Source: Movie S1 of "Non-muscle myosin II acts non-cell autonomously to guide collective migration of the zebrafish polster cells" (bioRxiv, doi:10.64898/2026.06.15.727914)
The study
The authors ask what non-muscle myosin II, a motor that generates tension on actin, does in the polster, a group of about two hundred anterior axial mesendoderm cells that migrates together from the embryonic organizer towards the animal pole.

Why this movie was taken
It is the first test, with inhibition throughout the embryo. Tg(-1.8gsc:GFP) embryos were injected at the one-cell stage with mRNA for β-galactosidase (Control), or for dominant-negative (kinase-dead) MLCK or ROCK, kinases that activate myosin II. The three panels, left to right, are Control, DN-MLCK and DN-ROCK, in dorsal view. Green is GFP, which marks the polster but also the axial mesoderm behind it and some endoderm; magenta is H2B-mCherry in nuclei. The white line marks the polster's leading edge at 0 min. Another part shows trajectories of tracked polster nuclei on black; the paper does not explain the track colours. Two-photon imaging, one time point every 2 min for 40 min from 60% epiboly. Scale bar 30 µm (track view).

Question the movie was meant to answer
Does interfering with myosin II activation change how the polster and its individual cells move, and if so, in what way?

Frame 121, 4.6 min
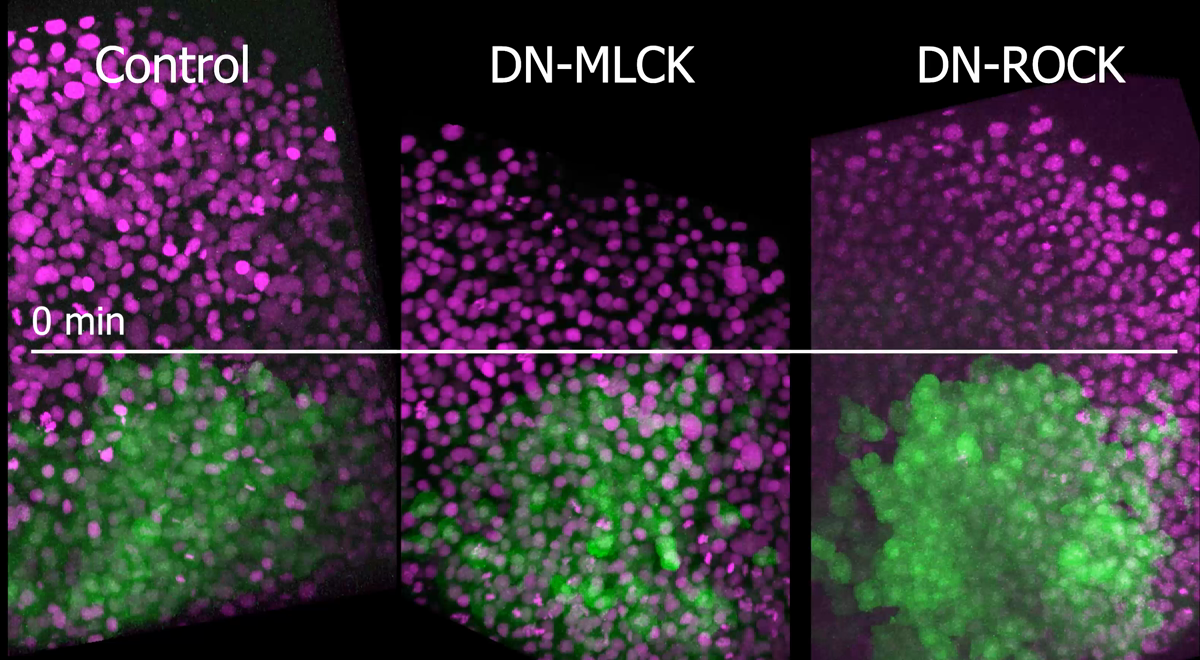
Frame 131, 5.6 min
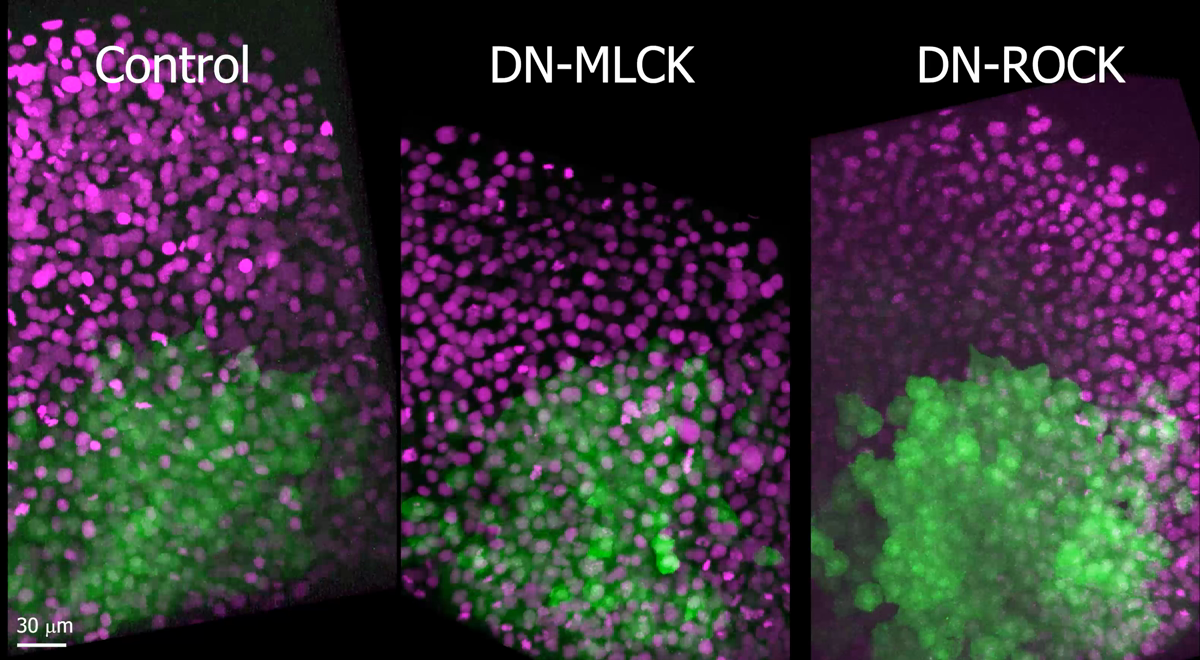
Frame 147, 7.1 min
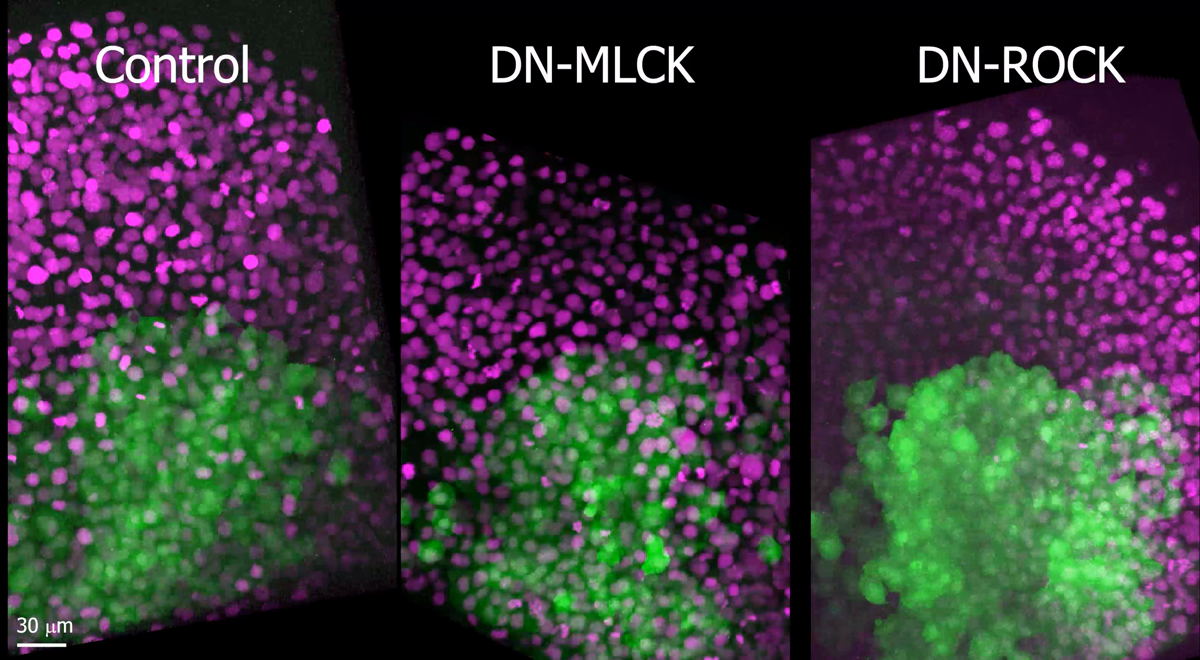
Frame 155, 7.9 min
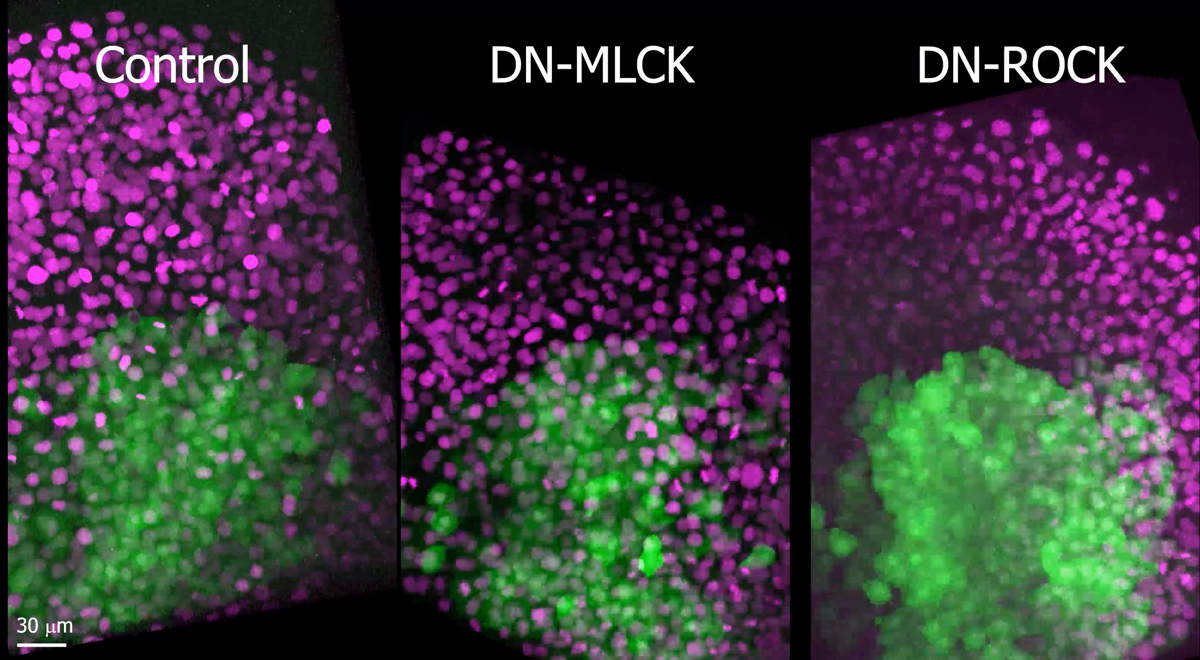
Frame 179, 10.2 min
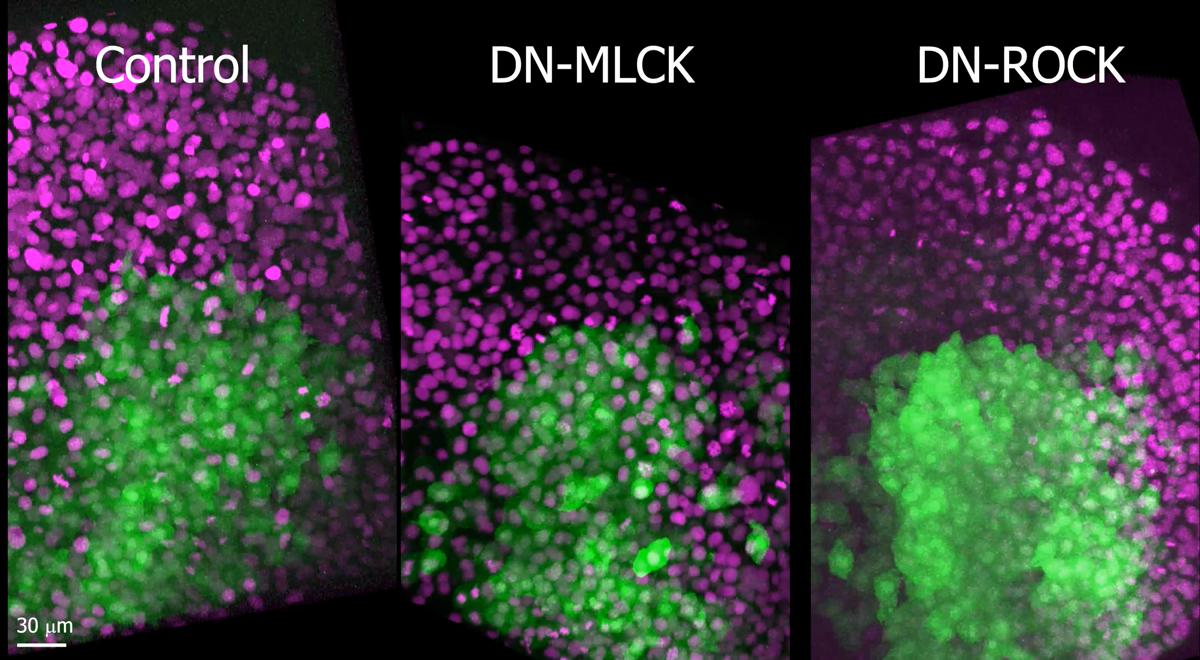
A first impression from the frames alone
The DN-MLCK migration defect may depend on the reference frame: surrounding tissue flows toward the margin while the polster crawls the other way. Frames and notes: nuclei ahead of the DN-MLCK front shift about 25-30 µm toward the margin over the pass, while those ahead of the control front shift about 15 µm animalward. Measured against those nuclei, the DN-MLCK front advances about 65-70 µm against about 70 µm in control, so much of its apparent deficit disappears. DN-ROCK keeps a deficit (about 50 µm). Inference: the two kinases may slow the group for different reasons, with weaker polster crawling in DN-ROCK and an opposing tissue flow or embryo rotation in DN-MLCK. Established knowledge: mesendoderm and neuroectoderm are mechanically coupled, so a weak polster could also drag the ectoderm less. Only one embryo per condition is shown.

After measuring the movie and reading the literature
Surrounding tissue motion changes one example's migration defect
In this movie the tissue around the migrating cells moves forward in the one control embryo and backward in the one DN-MLCK embryo, so more than half of the gap in leading-edge advance between these two embryos disappears when the edge is measured against the nuclei ahead of it; why the tissue moves differently was not tested.

What could not be tested comes first. The movie shows no fixed landmark and does not separate germ layers by depth, and there is one embryo per condition. The cause of the tissue motion is therefore inferred.

The polster advances beneath or beside ectoderm that is itself moving. Ahead of the front, 0 of 30 followed nuclei move marginward in the control, 48 of 49 in DN-MLCK and 54 of 55 in DN-ROCK, with medians of -16, +26 and +9 µm. The mean sign is constant in 11 of 11 intervals for control and for DN-MLCK. Fronts advance 91, 38 and 44 µm in the image, and about 73, 62 and 53 µm against those nuclei. A sparser masked estimate of the control flow gives 84, 61 and 51. The front deficit thus shrinks by 57-80% in DN-MLCK and 30-60% in DN-ROCK, so the reader's contrast between kinases is one of degree, within the uncertainty of one control.

Tracked cells point the same way. DN-MLCK median angle falls from 61 to 24 or 16 degrees, depending on which tissue is subtracted; with the least favourable control estimate about half the axial deficit remains. Adding 40 µm of drift to control tracks gives 35 degrees, the published DN-MLCK median. That shows sensitivity, not cause.

Is it whole-embryo motion? Partly consistent. The DN-MLCK minus control offset lies within 30-55 µm at 89 of 101 sites ahead and 25 of 28 on the right, but at only 14 of 28 on the left; one translation explains 80% of it. Ectoderm and polster do not fluctuate together. In the drug movie, ML-7 differs from DMSO by only 4-6 µm and Y-27632 has the opposite sign. The offset is marginward in 2 of 2 MLCK-inhibited embryos but also in 1 of 2 controls. I put embryo-specific motion at 0.45 and treatment-related flow at 0.22.

The paper plots no surrounding motion in the five figures viewed, and no correction appears in the passages read. It does name epiboly and convergence-extension as confounders. Its main conclusion probably stands: 5 of 5 inhibited embryos advance less against their surroundings than 2 of 2 controls, and polster replacement and protrusion data support a defect in the polster.

Opposing flows of these tissues are already published (PMC12227548). What is added is a caution on effect size for one embryo pair. The decisive test is depth-resolved ectoderm flow against the margin in all 19 recorded embryos.

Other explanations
1) Treatment-related ectoderm flow or faster net epiboly with MLCK inhibition, about 0.22. For: steady in 11 of 11 intervals; marginward in 2 of 2 MLCK-inhibited embryos. Against: DMSO is marginward too, and ML-7 differs from it by only 4-6 µm.
2) A weak polster drags the ectoderm less, or mesendoderm-neuroectoderm coupling changes, about 0.15. For: coupling is published (PMC12227548); S1 offsets away from control are larger ahead of the front than at the sides (DN-ROCK 26.7 against 16.0, DN-MLCK 43.3 against 38.5 on the right). Against: in DMSO a fast polster faces marginward tissue, more so nearer the front; Y-27632, with a slow polster, faces animalward tissue.
3) The two kinases slow the polster for different reasons (first reader), about 0.06. For: DN-ROCK keeps the larger residual under both control estimates (20-33 against 10-23 µm). Against: both shrink, n = 1 each, and the difference is no larger than the spread of the control estimate.
4) Ectoderm is the wrong frame and the whole deficit is intrinsic to the polster, about 0.10. For: polster-only inhibition cuts axial velocity by 65% and 37%, and protrusions randomise beside inhibited neighbours. It cannot explain the motion of the surroundings.
5) Measurement error, about 0.02 for the sign, larger for the size of the control value (-7 to -20 µm by method).

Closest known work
Nearest: PMC12227548 (opened, searched and part read). Zebrafish neuroectoderm and axial mesendoderm show opposing movements; front mesendoderm pulls neuroectoderm posteriorly and rear cells drag it anteriorly. Same: counterflow and coupling of the two tissues. Different: anterior neural plate at about 7.5-10 hpf, no DN-MLCK or DN-ROCK in what I read, not used to correct polster speed. Left as new: only the measured size of the frame effect on these polster metrics, in one embryo pair.
PMC4339552 (opened by keyword): sin1 morphants, slower and less persistent prechordal plate cells, Imaris tracking at 2 min; no correction in the passages returned.
PMC6365057 (not opened, abstract only): Frizzled7 in prechordal plate migration.
The friction study cited there as ref. 32 was not found by search; a lead only.

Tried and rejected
My first claim that the offset is near-uniform almost everywhere: narrowed, left side only 14 of 28 sites. Shared interval-to-interval jitter as a sign of rigid motion: not found (r 0.37, 0.24, -0.51). Different mechanisms for the two kinases: not supported. Simple drag by the polster: disfavoured by S2, not excluded. Dot centroids as displacement: rejected, the cell set changes. First dot linker (control 56 µm): lost fast cells; replaced (64 µm). Blebbistatin front in a check failed (negative); read from half-height of the green profile (about 39 µm). S2 bands at y120-150 dropped, since the fronts pass through them. GFP-poor mask for control is sparse, but its results, which weaken the claim, are reported.

